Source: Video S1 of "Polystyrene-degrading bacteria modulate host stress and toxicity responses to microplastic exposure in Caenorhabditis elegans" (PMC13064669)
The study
The authors feed Caenorhabditis elegans one of three bacteria, with or without 1-µm polystyrene microspheres (Mi-PS), and measure the worms' physiology. Enterobacter hormaechei LG3 and Bacillus amyloliquefaciens SCGB1 were already known to degrade polystyrene; Escherichia coli OP50, the standard laboratory food, does not.

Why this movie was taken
It is a representative recording of feeding behaviour and pharyngeal activity on NGM plates after 100 h of exposure. The worms are probably strain AU37 (immune-compromised p38 MAPK pathway, stress-hypersensitive), the main strain used; the caption does not say. The images look like transmitted light, with no fluorescent marker visible. Six panels: top row LG3, middle SCGB1, bottom OP50; left column without Mi-PS, right column with Mi-PS. B and D are labelled 10 mg/L. F is labelled "with Mi-PS [0mg/L]", possibly a typing error for 10 mg/L; this is unsure. What the yellow arrows mark is not stated. Scale bar 50 µm (printed in F). No clock is printed and the frame interval is not given.

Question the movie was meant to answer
Does feeding and pharyngeal activity differ between bacterial diets, and between worms with and without Mi-PS?

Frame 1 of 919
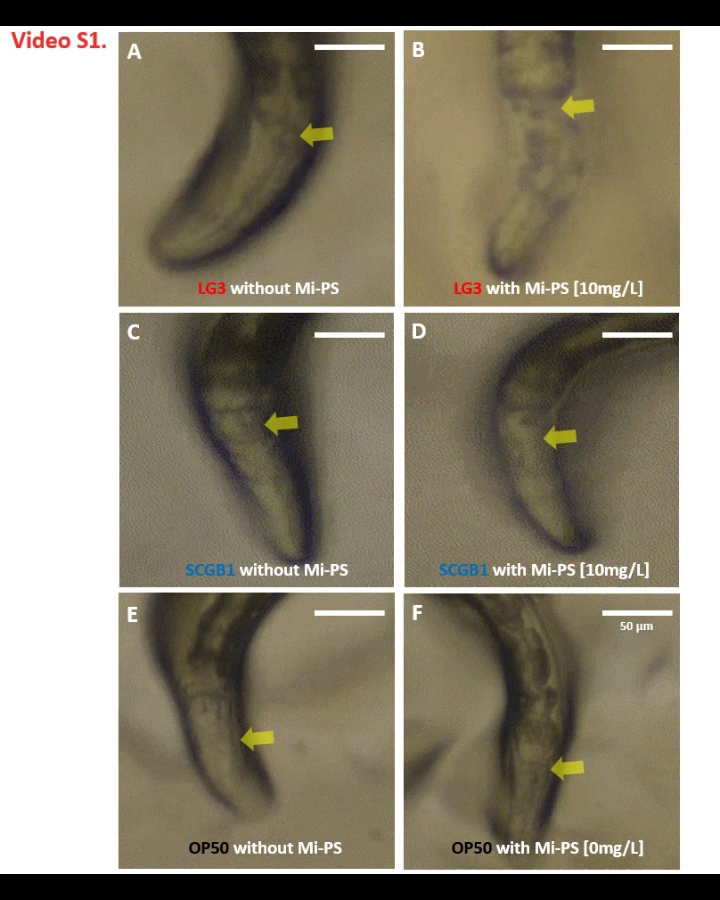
Each panel shows the head of one worm, whose pharynx, a tube of muscle, neurons, epithelium and glands, pumps bacteria from the mouth into the intestine. In *C. elegans* generally, the corpus and terminal bulb contract almost together. Relaxation of the corpus traps bacteria and expels liquid, isthmus peristalsis carries the food back, and the cuticular grinder in the terminal bulb crushes it. The muscle is myogenic, but the cholinergic MC neurons drive fast pumping, M3 shortens each contraction, M4 drives isthmus peristalsis, and serotonin raises the rate on food to roughly 200–300 pumps per minute.

Microspheres of 1 µm are close to bacterial size, so the pump can swallow them. The comparison asks whether diet or beads alter this rhythm, through food quality, toxicity or gut load, for instance.

At this moment the pale pharynx fills each head, and the darker, granule-rich intestine begins behind it. The arrows probably mark sites for judging pumping: near the terminal bulb in the LG3 worms and the SCGB1 worm without beads, but apparently further forward in the OP50 worms. No pharynx looks grossly deformed, although focus and lighting differ, especially in the LG3 worm with beads. Individual beads cannot be identified, and a still frame cannot show whether any worm is pumping.

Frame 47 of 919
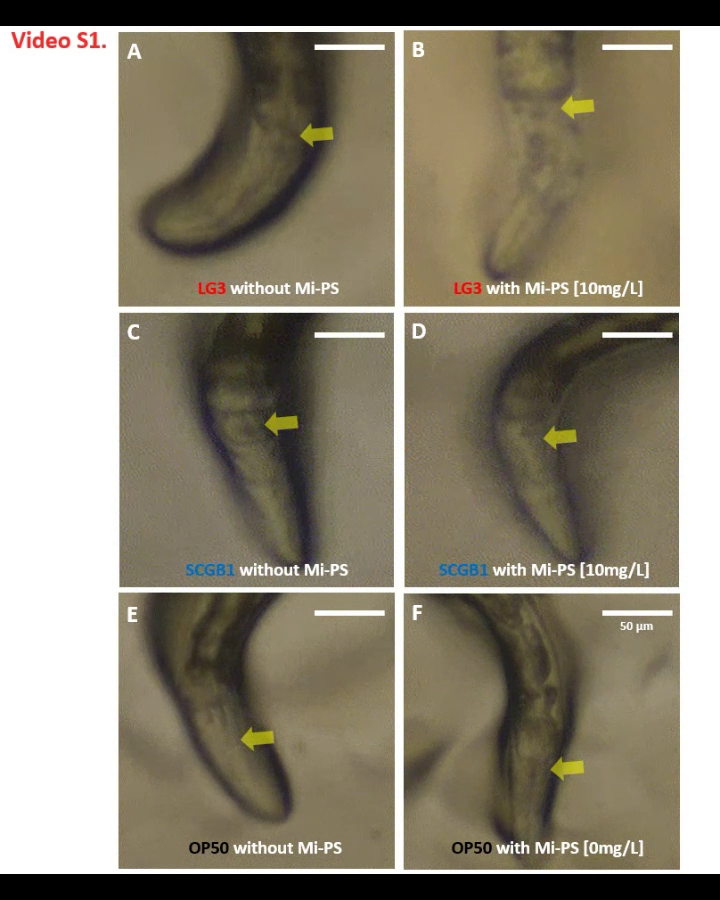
Worms in several panels are swinging their heads, using body-wall muscle rather than the pharynx. The opening posture is a held still, and near frame 20 the panels change posture together, most obviously in the OP50 worm without beads; that is the start of playback, not a movement. From there this worm carries its nearly straight head across to the other side and settles into a gentle curve. The LG3 worm without beads extends and curls its head, and both SCGB1 worms reach forward. In *C. elegans* generally, opposed dorsal and ventral head muscles, driven by neurons such as RMD and SMD, make such foraging movements, which bring the mouth to new bacteria. The LG3 and OP50 worms with beads move less, the latter only rocking its nose slightly sideways, but the SCGB1 worm with beads does move, so there is no consistent bead effect.

Four worms pass near their opening postures together around frame 40, so the opening still was probably taken from this same footage. Pumping remains unresolved: changes in pharyngeal texture could be contraction, focus or head motion. The arrows stay fixed while the pharynx moves past them.

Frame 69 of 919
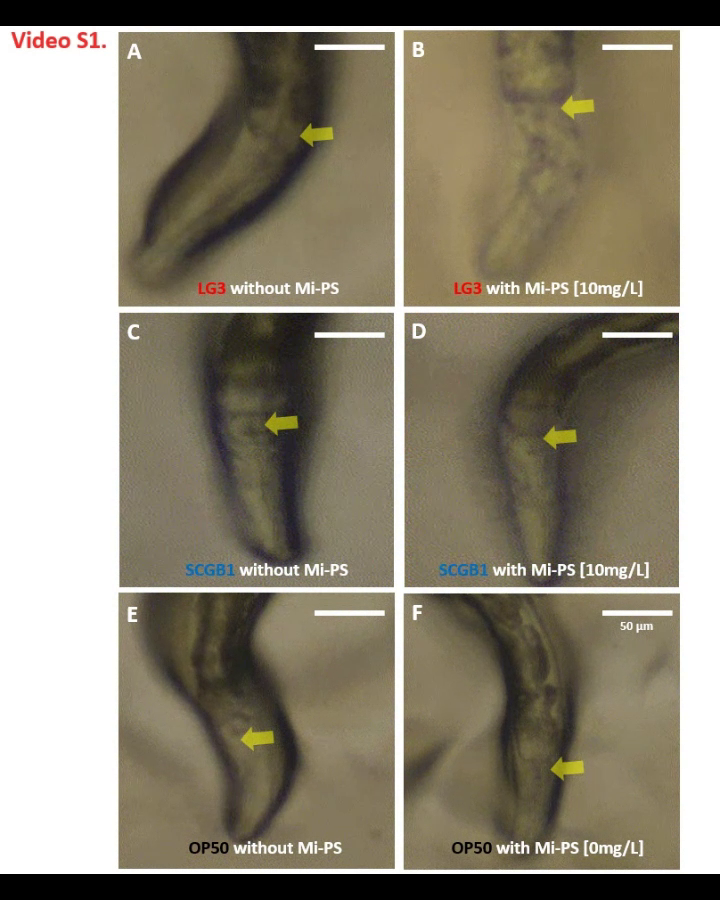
The worms are still sweeping their heads, and the OP50 worm without beads bends most: it first holds its head nearly straight, then quickly flexes the front part the other way, giving the head and neck an S-shape. The body behind stays almost in place, so this is head steering rather than crawling. In *C. elegans* generally, muscle on one side shortens while the opposite side is relaxed, partly through GABA neurons such as RME, which limit the depth of head bends.

The LG3 worm without beads uncurls its head, and its tip blurs, probably by lifting out of the focal plane. Both SCGB1 worms also swing their heads. The two other bead-exposed worms again move little, so exposure does not track consistently with movement.

A curved boundary becomes visible beside the arrow in the OP50 worm without beads. It may be the edge of a pharyngeal bulb, but it appears as the head moves, so it is not evidence of a pump.

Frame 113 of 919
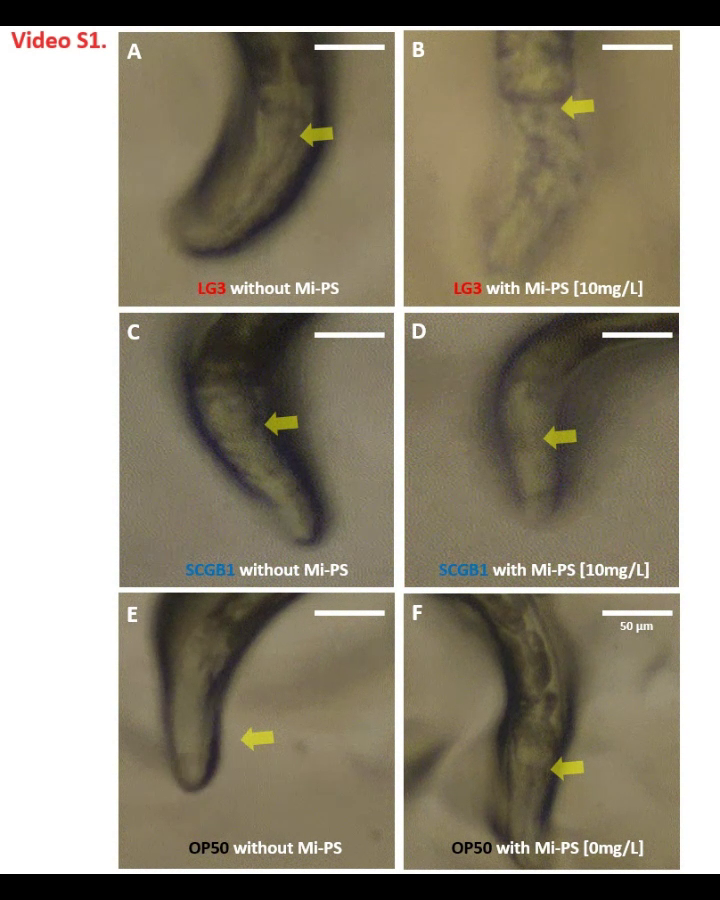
The OP50 worm without beads relaxes its S-shaped bend: the front of the head swings across, then extends almost straight while the body behind shifts little. Head muscle on the previously shortened side is probably letting go as the opposite side takes over. The LG3 worm without beads makes a smaller back-and-forth sweep, and the SCGB1 worm without beads releases its nose hook and bends slightly the other way. The SCGB1 worm with beads starts to draw its head back, probably by shortening muscle along the neck. The bead-exposed worms on LG3 and OP50 still barely move.

All four mobile worms then jump to new postures near frame 103, the OP50 worm without beads most of all. Independent animals would not do this, so it is probably a restart of a looped clip, not an escape response.

As that OP50 worm straightens, a rounded structure with a small central mark comes to the arrow, just ahead of the dark intestine. It is probably the terminal bulb with its grinder. The SCGB1 worm without beads shows a similar rounded outline with a dark centre at its own arrow, so the arrows probably point to this bulb. I see no clear grinder stroke, so pumping remains unresolved.

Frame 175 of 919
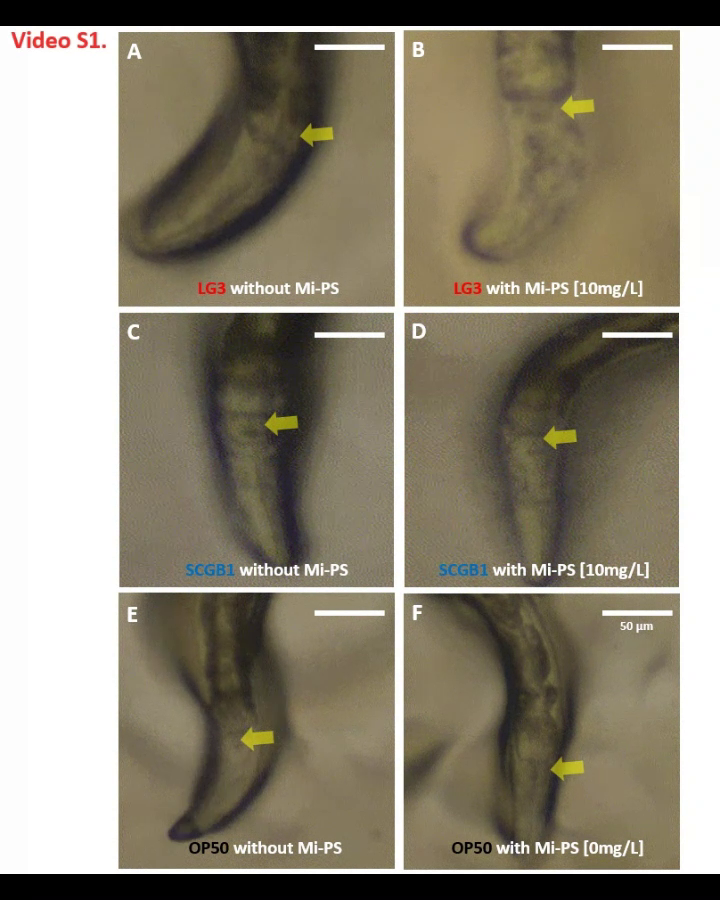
The worms are pushing their heads forward as well as steering them. In the OP50 worm without beads, the front of the intestine and the pharynx ahead of it advance together, so the body is moving, not just the head bending. The head swings to one side, pauses there, then curls the other way. This fits alternating contraction of opposed head muscles on top of a short forward advance, probably driven by body-wall muscle. The LG3 worm without beads and the SCGB1 worm with beads also reach forward, while the SCGB1 worm without beads straightens. These four sequences match what the same worms did 92 frames earlier, so they are probably the same footage rather than a second bout.

The LG3 worm with beads, by contrast, now bends its nose tip sideways as the tip sharpens into focus, and holds it as a hook. Only the OP50 worm with beads stays nearly still. Its nose rocks a few micrometres from side to side, and a small shift near frame 125, not shared by the others, is probably a cut in its own clip.

A curved mark in the presumed terminal bulb of the OP50 worm without beads changes shape while the head is held to the side. It could be the grinder moving, but body motion and focus could also do this, so no pumping rate can be read.

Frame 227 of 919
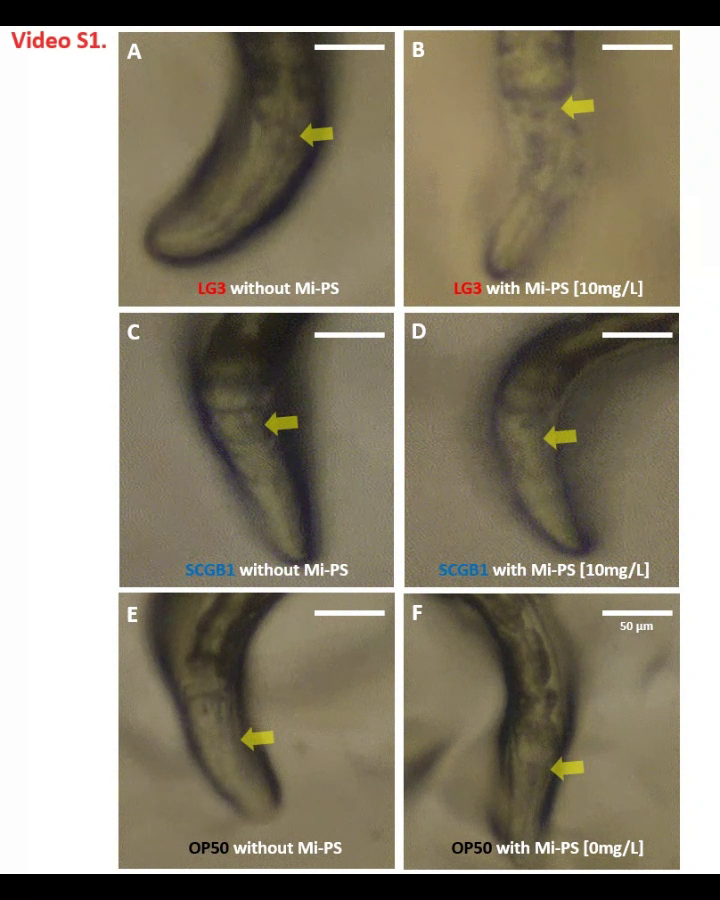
The worms are again steering and repositioning their heads, while the pharynx gives no readable feeding stroke. The SCGB1 worm with beads first draws its head back, gradually and then quickly, just before all four mobile worms jump together near frame 197. Afterwards it advances and curls its nose to one side. The retreat before the jump is probably real shortening along the neck by body-wall muscle, so this bead-exposed worm can move both ways; the further step back at the jump is probably a cut.

The LG3 worm with beads loses its nose hook in a single step near frame 177, before the others jump. Muscle relaxing would uncurl the nose through intermediate postures, so this is probably a cut in its own clip. The OP50 worm with beads still barely moves.

The OP50 worm without beads is abruptly displaced back and aside in the shared jump, which is a playback restart rather than a reversal. Afterwards it extends and curls its head the opposite way, as before. Small dark marks become clear just ahead of its intestine, probably the grinder region of the terminal bulb. They travel with the head and now sit behind the arrow, so their movement cannot be counted as pumping.

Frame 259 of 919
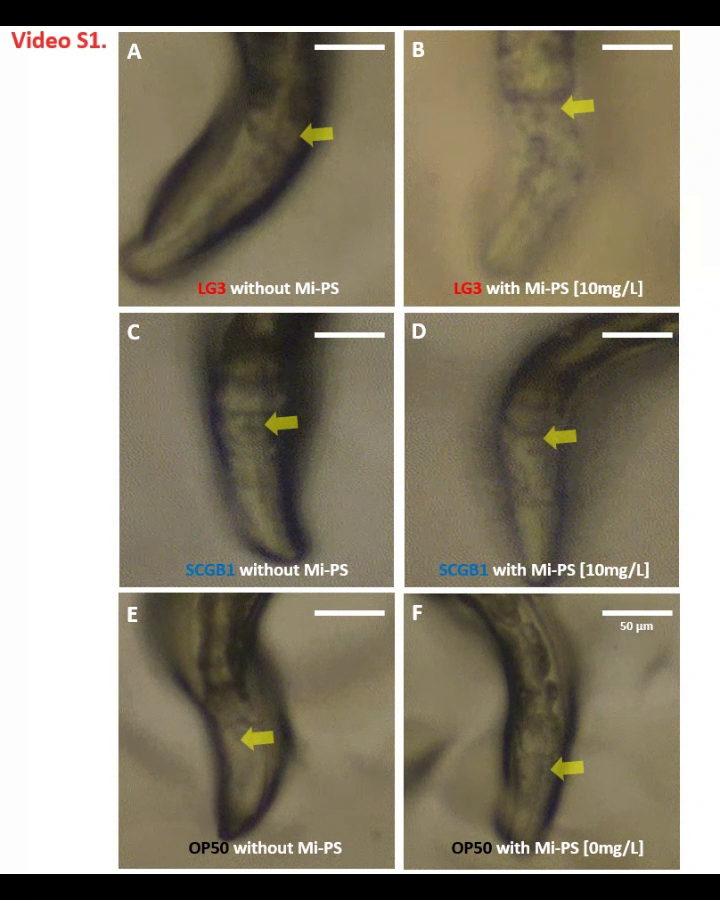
The OP50 worm without beads bends its head from the front end and lets the bend spread back. Its head first uncurls and holds nearly straight. The nose then flexes to the opposite side, and the bend reaches the neck, ending in an S-shape while the front of the intestine shifts little. This order fits muscle contraction passing backward from the head, as in *C. elegans* forward waves. There is no jump within the bend itself, so the order is probably real behaviour, but the postures match the bend I described up to frame 69 and are probably the same footage.

The LG3 worm without beads uncurls and reaches forward, the bead-exposed SCGB1 worm releases its curl and extends, and the SCGB1 worm without beads straightens, then hooks its nose. The LG3 worm with beads hardly changes posture. The OP50 worm with beads shifts by a few micrometres near frame 247, probably another cut in its own clip.

In the bending OP50 worm, the presumed grinder mark comes to the arrow and changes from short lines to a dot under an arc, then a curved streak. Grinder rotation is possible, but it coincides with the bend, so rolling or focus could explain it. It does not repeat as a rhythm.

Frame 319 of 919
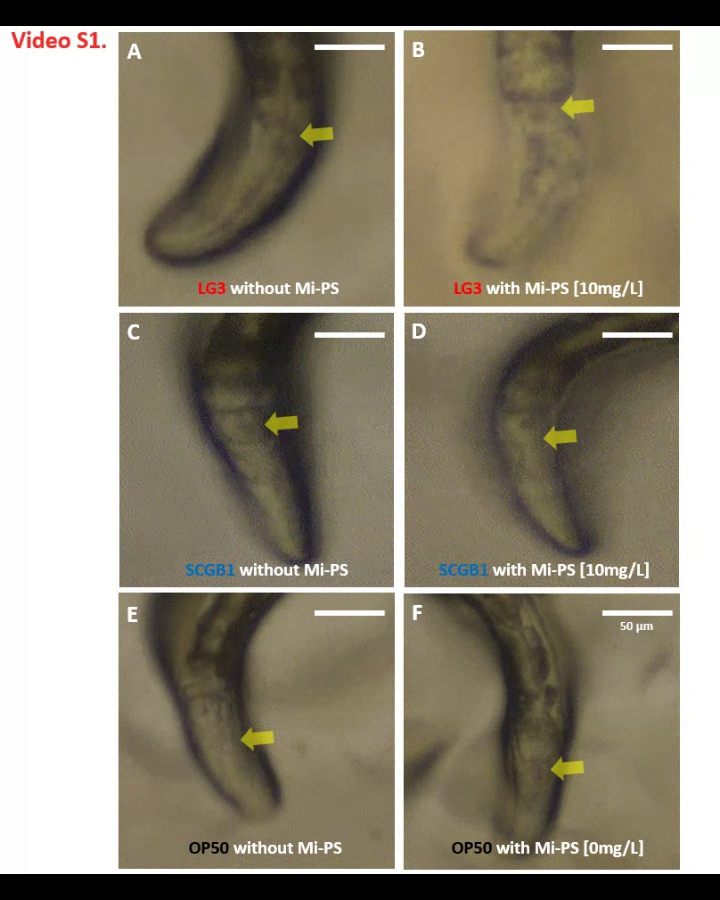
The worms without beads on OP50 and the SCGB1 worm with beads push their heads forward, then steer them sideways. In the OP50 worm, the nose first hooks to one side and straightens. After an abrupt shared change of posture in four panels, its head extends, the front of its intestine advances, and its nose curls the opposite way. Body-wall muscle probably drives the advance and opposed head muscles the bend. The SCGB1 worm without beads uncurls and reaches forward, and the LG3 worm with beads again flexes its nose tip.

The shared change is probably another playback restart, because the OP50 sequence closely matches the one I described up to frame 227. The SCGB1 worm with beads again begins to draw its head back before that change. The withdrawal is therefore part of its recorded behaviour, while the extra step at the cut is not.

The OP50 worm's presumed grinder marks reappear behind the arrow after the same advance, so they add no independent pumping evidence. The OP50 worm with beads stays nearly still, apart from a slow, slight rocking of its nose.

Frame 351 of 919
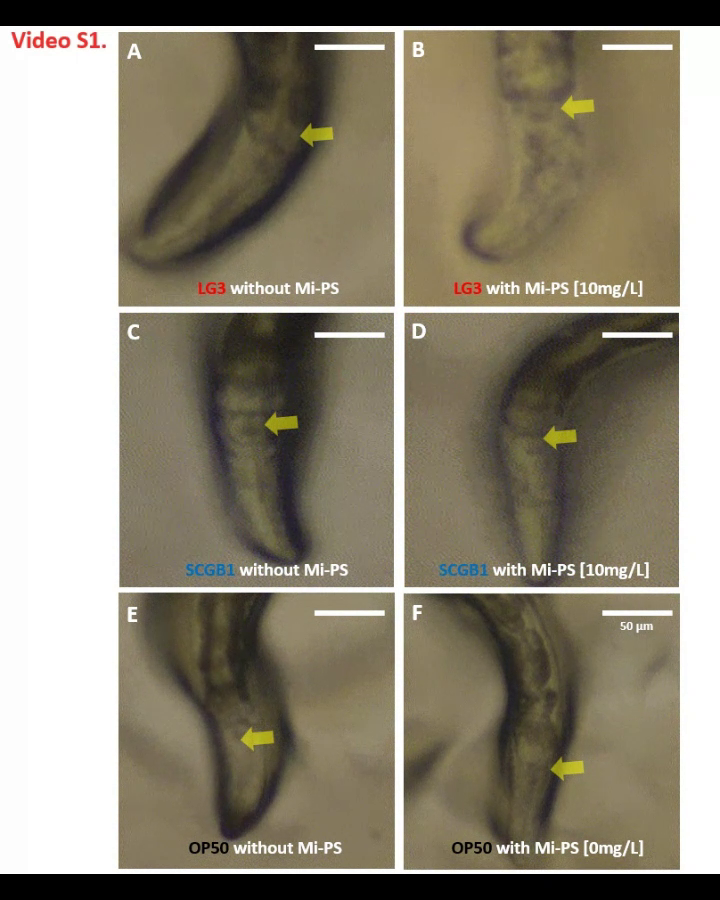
The OP50 worm without beads again bends its head from the nose backward: it uncurls, holds nearly straight, then its nose flexes to the opposite side and the bend enters the neck, leaving an S-shape while the front of the intestine shifts little. The order still fits head muscle contracting ahead of neck muscle. However, the timing and postures closely match those I described up to frame 259, and the LG3 worm without beads and both SCGB1 worms also repeat their earlier extensions and nose hook. This is probably the same footage replayed, not another bout of foraging.

The presumed grinder marks also run through the same lines, dot and arc, and streak at the same stage of the bend, so their recurrence adds no stroke to count.

The nose of the LG3 worm with beads flexes further sideways and stays hooked, probably through sustained one-sided head-muscle contraction. This matches its flexion up to frame 175, so this worm probably loops too, but over about 182 frames rather than 92. The OP50 worm with beads barely moves. Neither shows a readable pump.

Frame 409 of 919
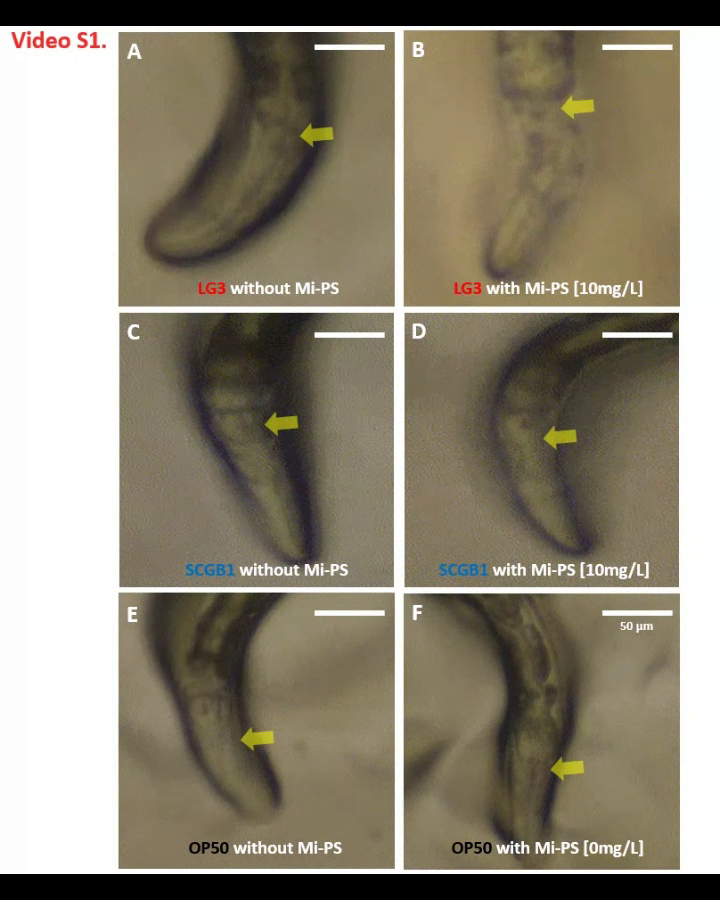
The OP50 worm without beads finishes one head bend and reverses it: the nose swings across to the opposite side and the front of the head then holds nearly straight while the intestine behind barely shifts. Relaxation of the shortened head muscle, with contraction of its opposing group, probably produces this. As the head straightens, the rounded presumed terminal bulb with its small central mark again sits at the arrow, as I described up to frame 113, with no visible grinder stroke.

The LG3 worm without beads, both SCGB1 worms and this OP50 worm then change posture together and repeat their earlier extensions and curls. This again points to a playback restart, so the recurrence adds no new foraging bout.

The LG3 worm with beads does not join that jump. Its hooked nose had already become straight in one step near frame 359, 182 frames after the same change near frame 177. This is a cut in its own clip, so the frames do not show how long the muscle held the hook or how it let go. The OP50 worm with beads hardly moves; its small shift near frame 369 also has its own timing. Pumping remains unreadable in all six worms.

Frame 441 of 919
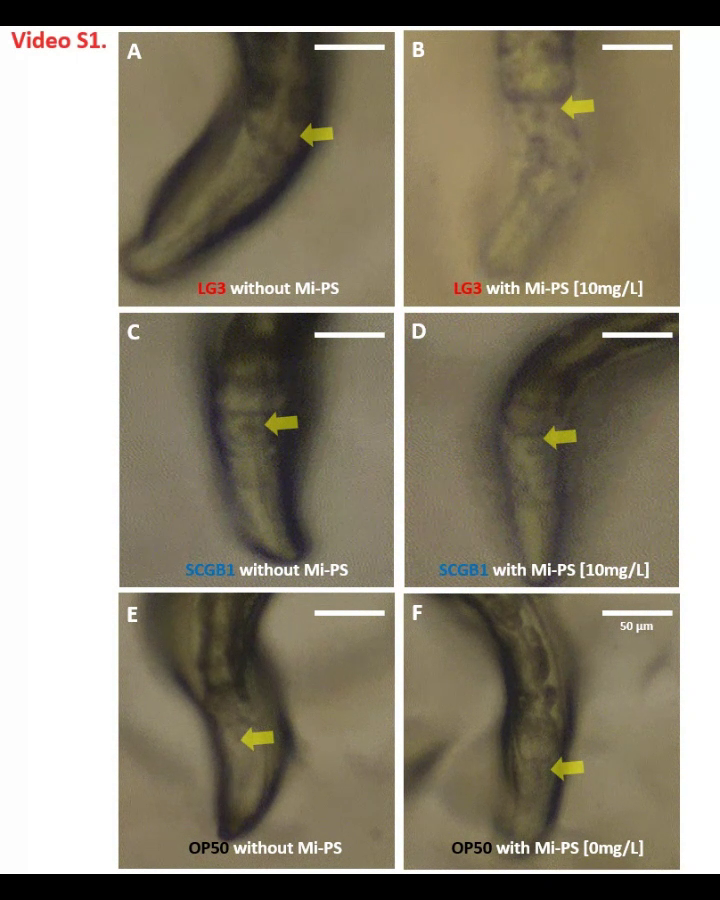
The OP50 worm without beads holds its head nearly straight, then its head muscles quickly flex the nose to the opposite side. The bend enters the neck and leaves an S-shape, while the front of the intestine shifts little. The order and postures match the bouts ending at frames 69, 259 and 351, always at multiples of 92 frames, and the LG3 worm without beads and both SCGB1 worms repeat their moves too. This is probably one short recording shown for the fifth time, so these four worms supply one sample of behaviour, not five. The presumed grinder marks again pass through lines, a dot under an arc, and a streak, adding no stroke to count.

The bead-exposed LG3 worm tilts its nose sideways and blurs, probably because the tip leaves the focal plane. In the OP50 worm with beads, the nose rocks slowly across by several micrometres. A pale rounded structure just behind the arrow, possibly a pharyngeal bulb or the front of the intestine, becomes clearer as it does so. A slight roll or focus change could explain that, so this is not evidence of pumping.

